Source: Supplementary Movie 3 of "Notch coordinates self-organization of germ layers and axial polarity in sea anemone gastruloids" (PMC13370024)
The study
The authors dissociate mid-gastrula embryos of the sea anemone Nematostella vectensis into single cells, let the cells reaggregate in low-adhesion wells ("gastruloids"), and study how germ layers and the body axis are re-established.

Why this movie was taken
It is part of the basic description of how one germ layer behaves early after reaggregation. The cells come from the β-Laminin::eGFP-CAAX reporter line, in which mesodermal cells make a membrane-tagged green fluorescent protein; no drug or knockdown is mentioned. Left panel: green signal over what appears to be a transmitted-light view of one gastruloid. Right panel: a surface intensity plot of the same view (545 by 545 pixels), in which height, on a 0 to 255 scale, stands for intensity; peaks represent mesodermal signal. The left panel has a black scale bar, but its length is not given. No clock is printed, and the start time, frame interval and number of cells seeded are not stated for this movie.

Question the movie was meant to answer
How are the mesodermal cells distributed in an early gastruloid, and does this change over time?

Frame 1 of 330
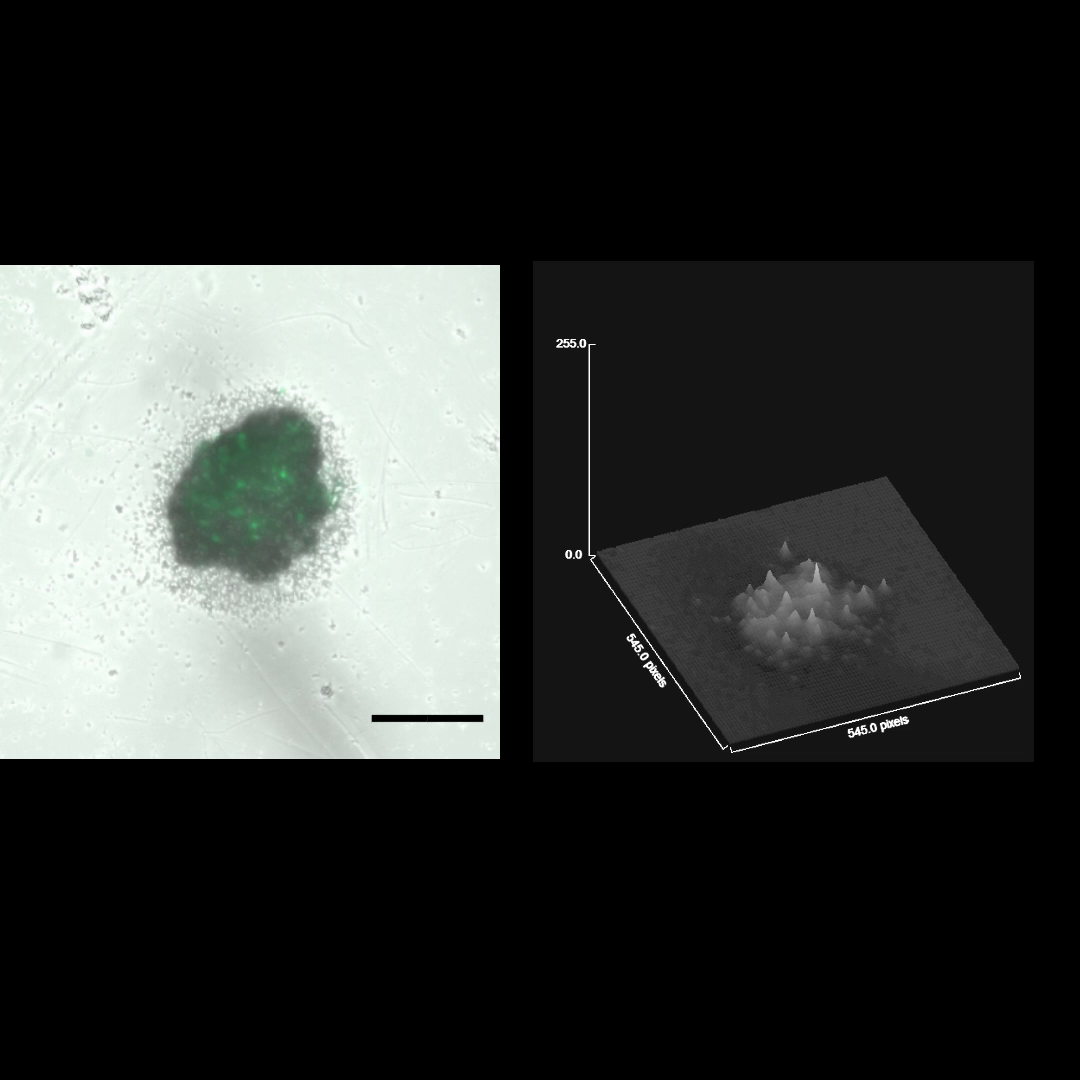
Nematostella builds its body from few tissue layers. In the intact gastrula, the mesoderm starts as a coherent plate at the future oral pole and folds inward to line the body cavity beneath the outer ectoderm. Dissociation at mid-gastrula destroys that arrangement, although the cells may well keep their germ-layer identity. In low-adhesion wells they can stick only to one another, so any new order has to come from cell-cell adhesion, motility and signalling. Here β-Laminin::eGFP-CAAX marks the membranes of mesodermal cells, and the movie asks whether these cells stay dispersed or gather together.

At this point the cells have cohered into a compact, opaque mass, but its lobed outline suggests that it has not yet rounded up under tissue tension or sealed itself with a smooth epithelium. Loose cells and probably cell debris surround it, and a few reporter-positive spots lie in this halo, so some mesodermal cells appear not to have been incorporated. Within the mass, mesodermal cells are scattered as single spots or small groups, giving many separate low peaks in the intensity plot rather than one dominant domain. The starting state is therefore intermixed, with no evident mesodermal pole, although the thick tissue hides how deep each cell lies and may dim the deeper ones.

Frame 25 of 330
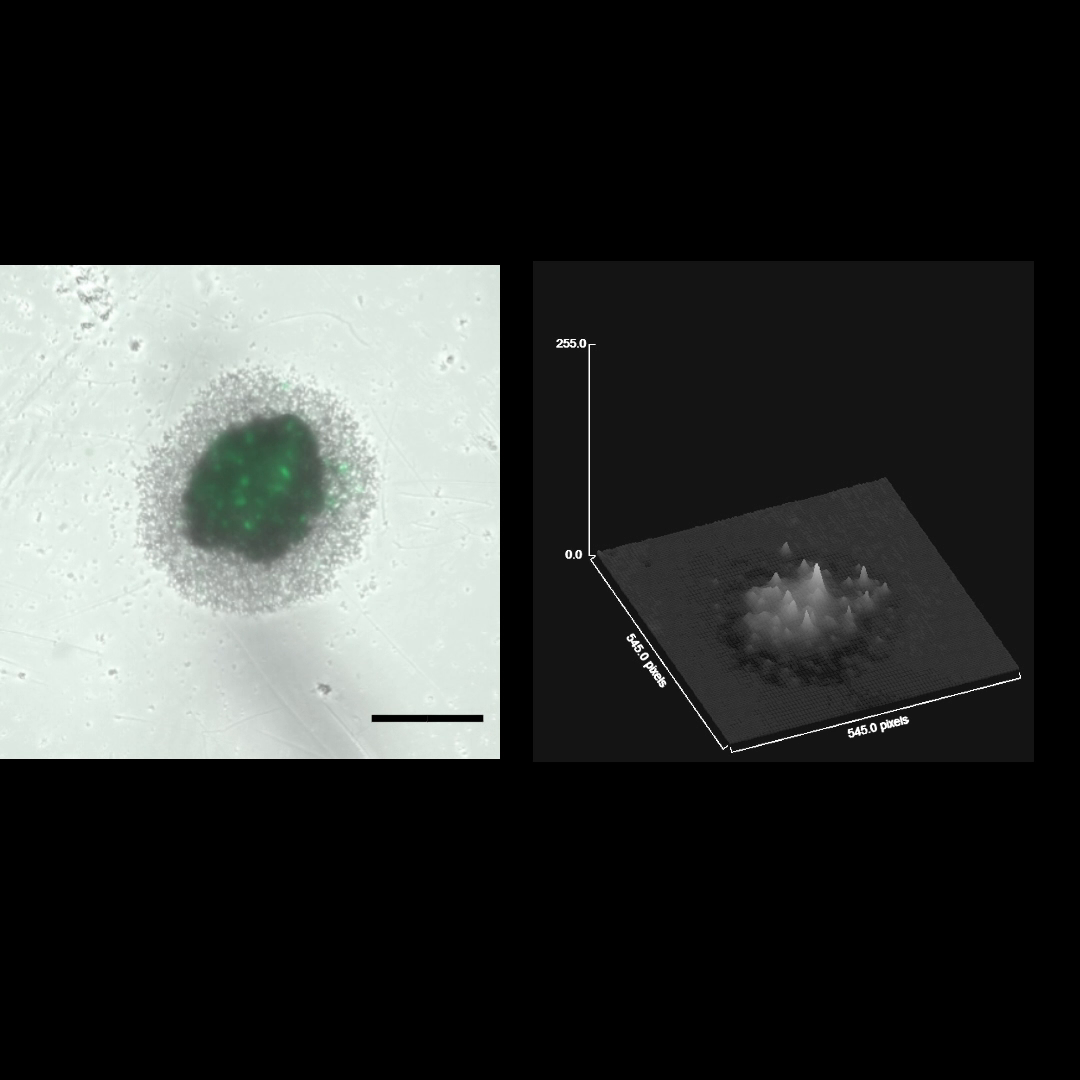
The aggregate is compacting: its cells are pulling into a smaller, smoother mass, with roughly a sixth less projected area, as the lobes flatten and the lower bulge is drawn in. Strengthening cadherin adhesion and actomyosin tension, which round up aggregates in other systems, probably drive this, though neither is labelled.

Meanwhile the surrounding halo widens and fills in, so the mass is not simply gathering up the loose cells. It is probably leaving behind or shedding weakly attached, damaged or dying cells and yolky debris. More reporter-positive spots lie in the halo on one flank, where mesodermal cells or their fragments seem to have detached or been left outside as the edge retreated.

Inside, mesodermal cells remain scattered. Several bright spots largely keep their relative positions while drawing about 8% closer together, almost exactly the linear shrinkage of the mass, and the intensity plot still has many peaks. That fits passive crowding by compaction better than active sorting, although blurring of the fainter spots could hide cells moving deeper.

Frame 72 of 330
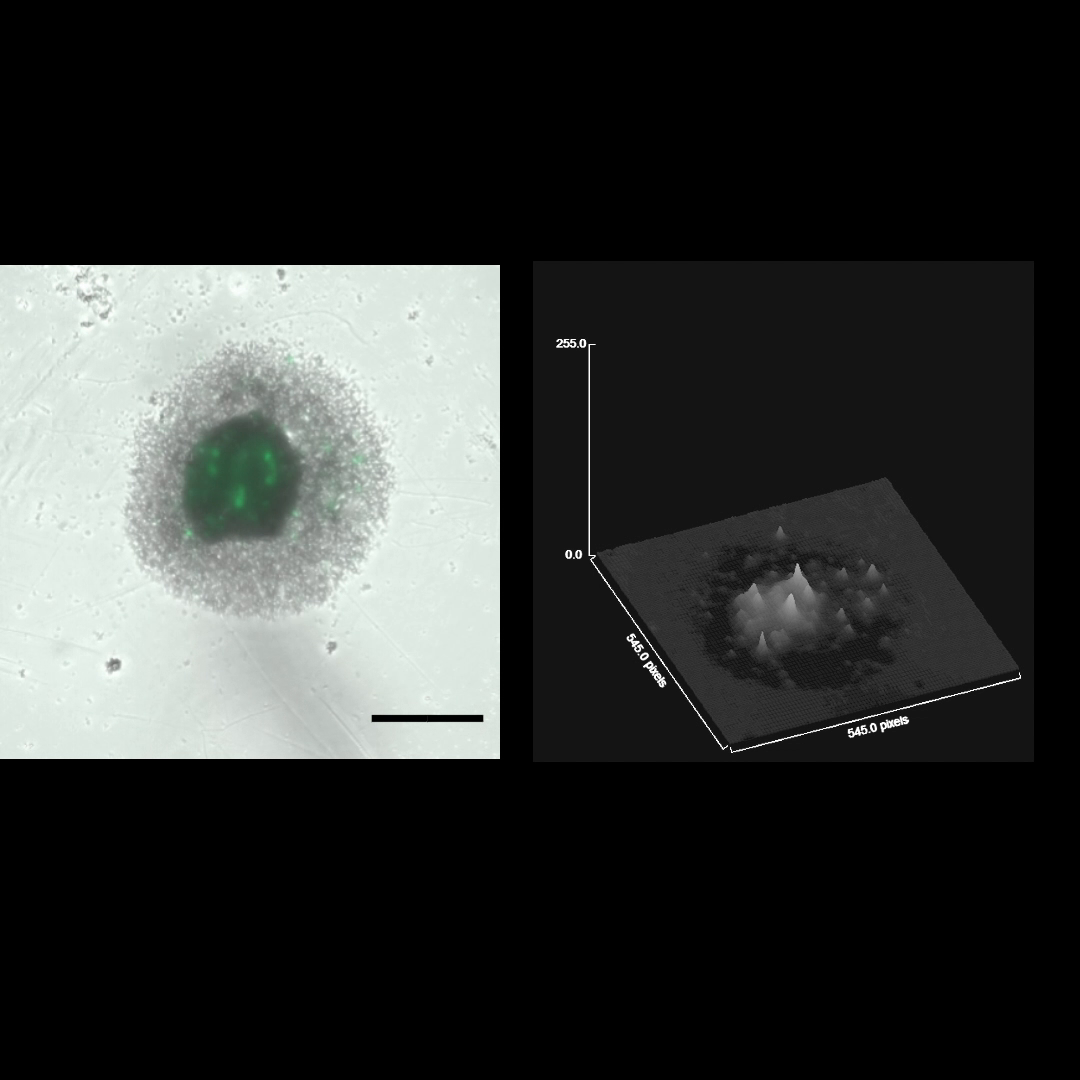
Mesodermal cells are starting to gather into local clusters while the aggregate keeps compacting. Near the middle, neighbouring reporter-positive spots close up into one elongated streak, and spots along one flank link into a short arc. The intensity plot now shows a few dominant peaks rather than many small ones. Passive crowding alone looks less sufficient here: the spot pattern as a whole hardly contracts any more, yet neighbouring spots join. Mesodermal cells probably hold on to each other when they meet, as differential adhesion would predict. The pattern also turns by roughly 20 degrees late in the interval and fits a rigid turn less well there, so the mass may be rolling; overlap in projection could mimic some of the merging, and fading small spots may be cells moving deeper. The clusters remain separate, so there is still no single mesodermal domain.

The mass loses about a fifth of its projected area as its upper shoulder pulls in, while the halo spreads. Reporter-positive material on that side stays outside, increasingly separated from the retreating edge. A new bright spot at the opposite lower margin may be mesodermal cells being squeezed out or left behind.

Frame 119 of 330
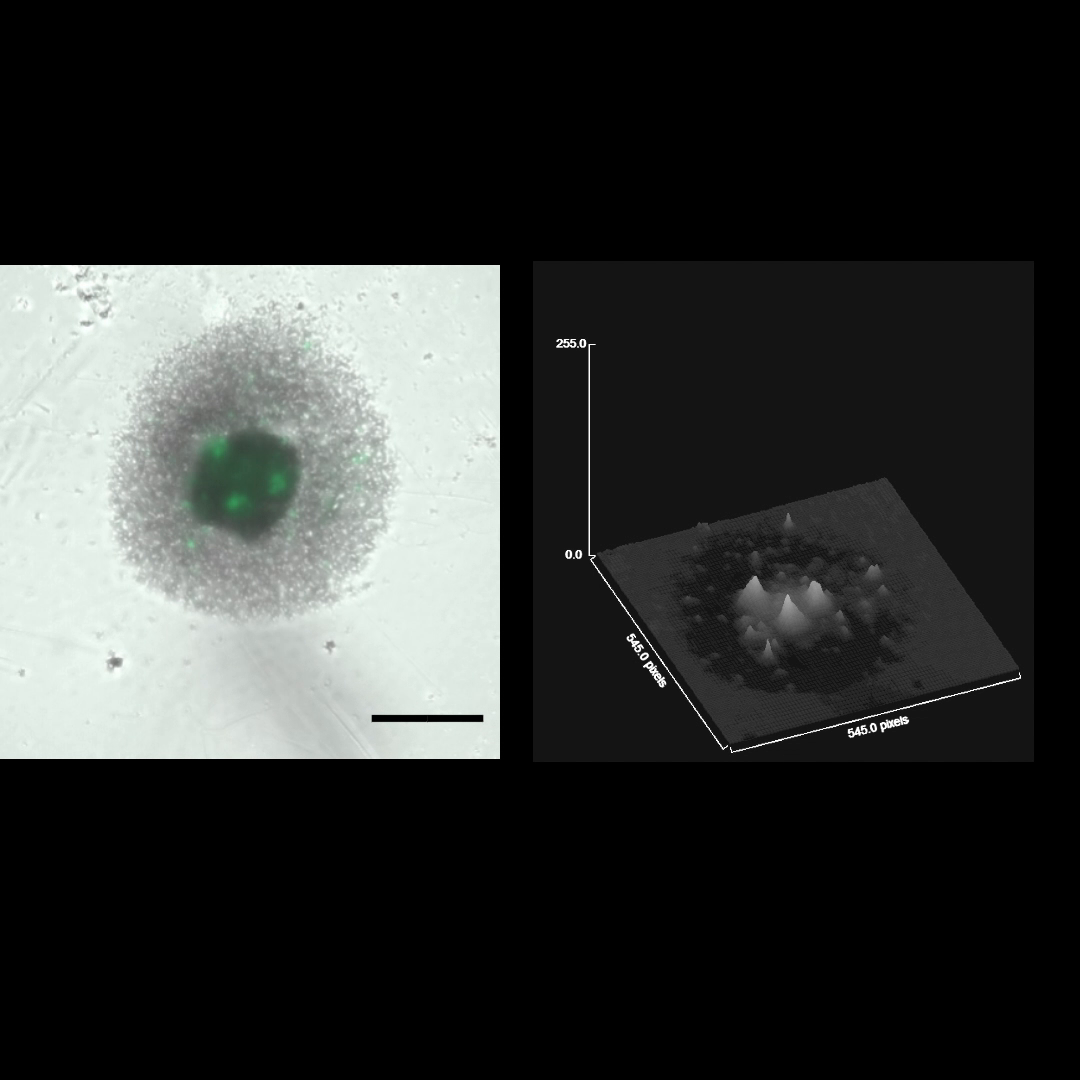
Mesodermal cells are coalescing into a few compact islands, which strengthens the case for sorting by mutual adhesion. The two or three spots near the upper left margin fuse into one patch, the arc on the right flank shortens and rounds up, and the lower central streak becomes a compact cluster, mostly late in the interval. The intensity plot now shows three broad-based peaks. They are no taller overall than before, so cells pooling together explains this better than stronger reporter expression. Rounding suggests that each island minimises its contact with non-mesodermal neighbours, as cohesive tissues do in other sorting systems. The islands remain well apart, with no single mesodermal domain. In the last step all three turn together by nearly 20 degrees as the mass shifts by about a tenth of its diameter, which helps bring one of them to the edge; its marginal place therefore need not come from its cells migrating there.

Compaction continues at much the same pace, with roughly a fifth less projected area. The reporter-positive spot at the lower margin now lies clearly outside. The edge has withdrawn from it, and it has also drifted outward with the spreading halo, so its cells were probably left behind and then carried off with the loose material.

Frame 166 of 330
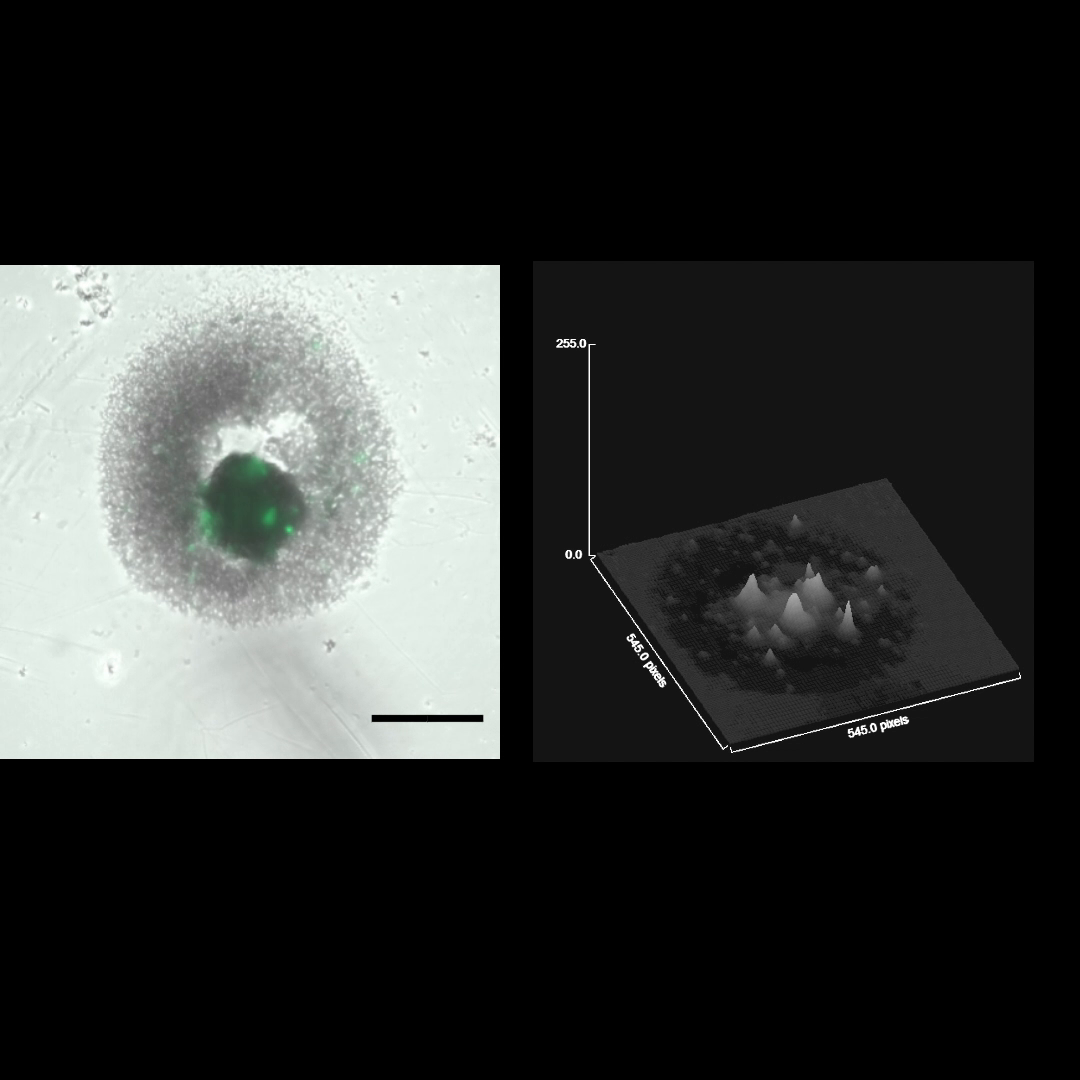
The aggregate has come loose from its surroundings and now moves as one cohesive body. A cleared gap opens in the halo from frame 129, and from frame 138 the mass shifts back and forth by about a fifth to two fifths of its diameter between recorded images, while reporter-positive spots farther out stay in place, which rules out stage drift. Emerging ciliary beating is a plausible motor, since Nematostella gastrulae are ciliated, but cilia are not visible, and recoil from tearing adhesions or fluid flow could contribute.

The three main mesodermal islands largely keep their mutual spacing. They rock together by 10 to 30 degrees in either direction, then in the last step swing round counterclockwise by about 65 degrees to the upper, left and lower-right parts of the mass. This is whole-body rotation more than cells migrating, and it implies that the islands are firmly held in the tissue. Their marginal positions therefore do not define an axis. Sorting has not visibly progressed to a single domain. Compaction goes on: the mass loses another sixth or so of its projected area, mostly before frame 148, and then levels off. The new sharp peak comes from a spot that nearly keeps its place while the mass moves off it and back against it, so it is probably a stationary cell or small clump outside, not a fourth island.

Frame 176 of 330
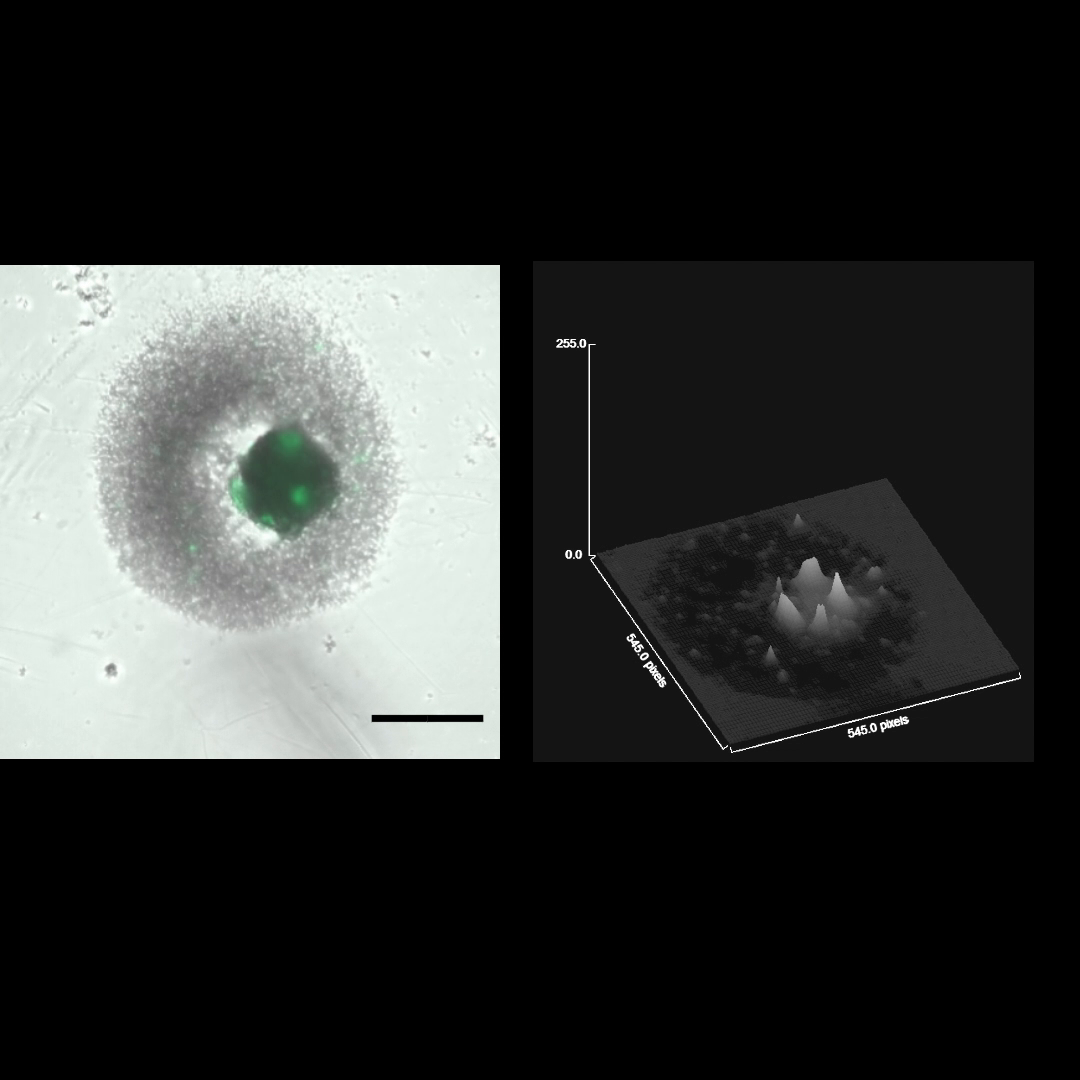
The gastruloid keeps moving as a cohesive body. It shifts by nearly half its diameter into the side of the halo it had been moving away from, opening a gap behind it, while the outlying reporter-positive spots stay put. Ciliary propulsion still fits, but the cilia cannot be seen and local flow could also carry a detached mass.

The three main mesodermal islands keep almost the same arrangement, so this is translation with little rotation and no visible further sorting. The marginal island now stands clear of the halo as a more translucent fringe on the dark mass. Because it travels with the mass, these cells are attached at its surface and not left behind. A smaller patch beside it, along the trailing edge, is now distinct and was probably masked before.

The sharp spot at the opposite margin is gone. It has not travelled with the mass, as an attached cell would have done; the body now covers its former place, so it may be hidden there or have been dislodged.

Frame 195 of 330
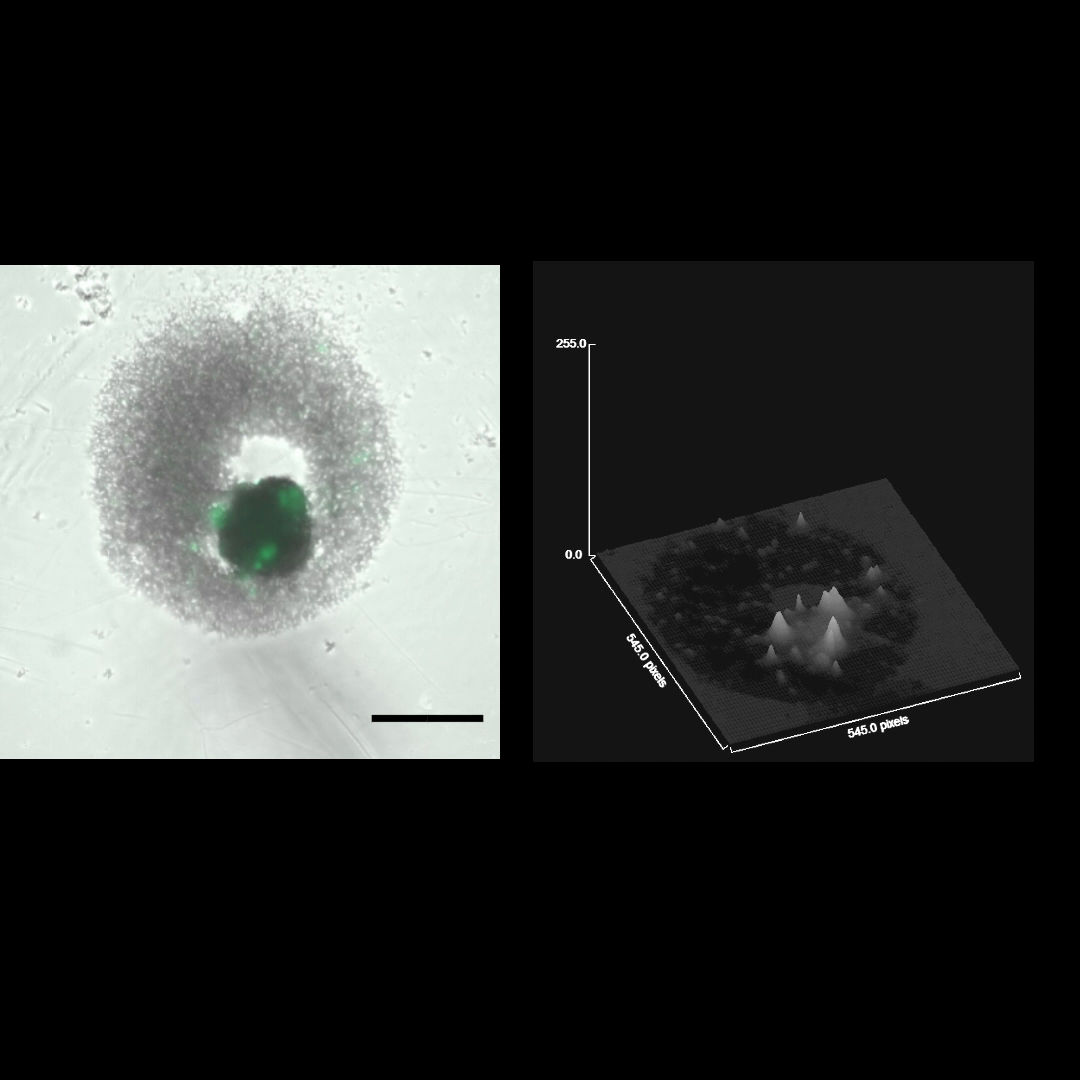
The gastruloid both travels and turns as one body. It makes two displacements, together about half its diameter, with clockwise rotation of roughly 20 to 40 degrees mainly in the first. Outlying reporter-positive spots stay put. Rotation fits ciliary driving, but a particle outside the halo also disappears around the first displacement, so a flow disturbance remains possible. The movement appears abrupt, perhaps because frames repeat between time points, so its speed is uncertain.

The main mesodermal islands mostly turn together and remain separate, again arguing for tissue-level transport over cell migration. Their slight changes in spacing and the loss of the smaller patch from view probably reflect tilting. The marginal island protrudes further and lags slightly in the second displacement, suggesting a looser attachment than I inferred.

Behind the mass a clear cavity opens, while the earlier gap refills with halo particles, so the halo is loose material that does not hold together as tissue. Sorting has not visibly advanced.

